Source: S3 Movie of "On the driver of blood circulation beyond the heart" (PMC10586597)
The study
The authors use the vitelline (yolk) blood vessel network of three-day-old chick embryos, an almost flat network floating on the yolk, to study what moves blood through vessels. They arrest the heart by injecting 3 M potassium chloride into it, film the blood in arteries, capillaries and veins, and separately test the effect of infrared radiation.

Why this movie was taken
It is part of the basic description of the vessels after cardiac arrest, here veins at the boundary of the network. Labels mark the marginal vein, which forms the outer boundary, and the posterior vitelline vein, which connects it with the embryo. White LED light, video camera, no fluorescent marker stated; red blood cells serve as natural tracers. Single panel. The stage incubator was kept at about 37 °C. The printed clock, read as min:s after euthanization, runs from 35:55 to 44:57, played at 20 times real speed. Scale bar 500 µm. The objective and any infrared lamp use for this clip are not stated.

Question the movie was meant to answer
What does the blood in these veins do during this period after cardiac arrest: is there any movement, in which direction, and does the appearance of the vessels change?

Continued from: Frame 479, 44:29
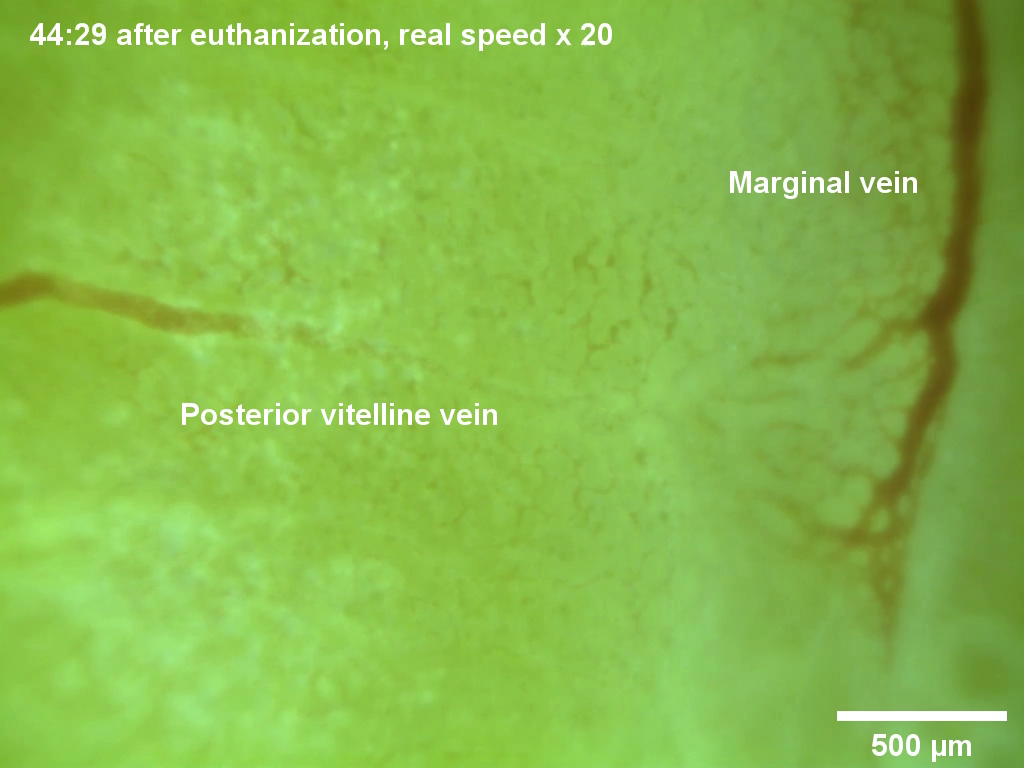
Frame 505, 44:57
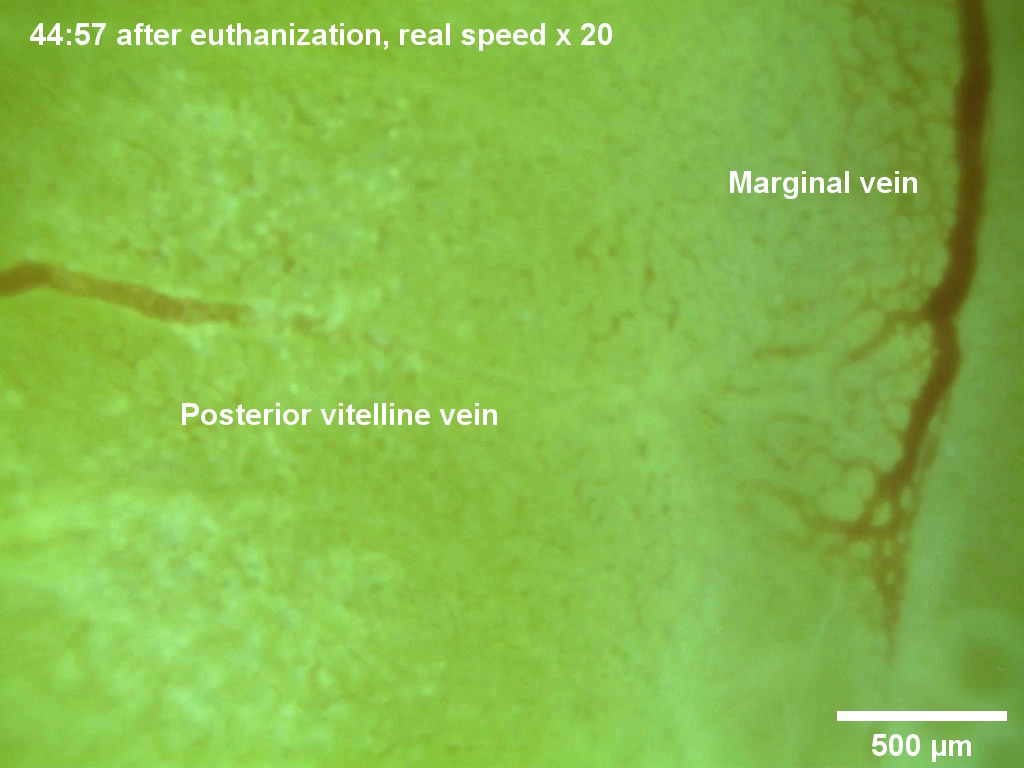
At the end of the film red cells still enter the posterior vitelline vein and move toward the embryo, 45 minutes after the heart stopped. They travel at about 16 µm per second near the confluence and 4 midway, fed by the long rootlet at about 10 µm per second, and stop before the beaded segment. That segment darkens further, while the dense column behind it stays put beside its tissue landmarks.

Red-cell-filled channels beside the marginal vein, and the rootlets, sharpen abruptly in the last few seconds along with the column's edges. This reflects focus, not refilling. The membrane shifts about 20–30 µm, mostly in one early step, without pumping visible blood.

Over these nine minutes flow near the confluence barely slowed, but the stream grew sparser and its cells piled up on the embryo side, so the zone of stopped cells spread toward the rim. No backflow was seen. A rapidly fading residual pressure would not easily keep the inflow so steady, yet slow wall recoil, a persistent pressure difference and a vessel-derived drive remain indistinguishable here.

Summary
In the living embryo, the heart pushes blood through the arteries and capillaries, and veins such as the marginal and posterior vitelline return it. Here the heart has been stopped for 36–45 minutes, yet red cells still flow along the vitelline vein toward the embryo.

Small clumps and gaps in the stream move at about 15–20 µm per second near the confluence of rootlets, slow along the vein, and reach about 1 µm per second or less in the embryo-side column. The cells come from the rootlets, chiefly a long one starting at the marginal vein's tapering end (about 5–12 µm per second).

Because cells arrive faster than they leave, they crowd on the embryo side. The column darkens and widens from 35:55, has a sharp end by about 38:45, and lengthens toward the rim, by about 150 µm between 39:19 and 43:44. From about 43:07 to 43:44 a clump lodges beyond it. By 44:57 the embryo-side half of the vein has stopped, while its rim end still flows.

The marginal vein keeps its calibre and dense filling. The membrane drifts without visibly pumping blood.

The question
Yes, the blood moves, in the normal venous direction, throughout the film. No reversal was found: the column's growth toward the rim is accumulation of cells that are themselves travelling toward the embryo. Flow near the confluence barely slows in nine minutes, although movement stops progressively farther from the embryo.

Appearance changes clearly. The rim side pales to a sparse thread, the embryo-side column darkens and widens, and a beaded segment forms beyond it. In the marginal vein no flow can be resolved, though movement within uniform packing would be hidden.

Speeds come from patterns of cells rather than single cells, and focus limits the shortest intervals. The movie cannot identify the driving force.

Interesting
1. The column boundary moves rimward while its cells move toward the embryo, as a queue lengthens. That direction is well supported. Why the cells stop is speculative: outflow resistance, aggregation or clotting. Anticoagulant before arrest, and pressure measured at both ends of the vein, would help separate these.

2. Inflow near the confluence stays almost steady from 36 to 45 minutes, unlike a rapidly fading residual pressure. Slow wall recoil or a vessel-derived drive would fit equally well. Cutting the vein on either side of this stretch, or flattening any pressure difference, would test whether flow needs a connection to the rest of the network.

3. Cells keep entering a vein whose embryo-side half is jammed. Plasma may seep through the packed cells, leak out, or distend the vein, whose column does widen. Fluorescent dextran in the plasma with labelled endothelium would show which.

4. Neighbouring rootlets behave differently: some deliver cells, while one holds an isolated segment in place throughout. This difference is clear; local packing or rootlet collapse is a guess that endothelial labelling could test.

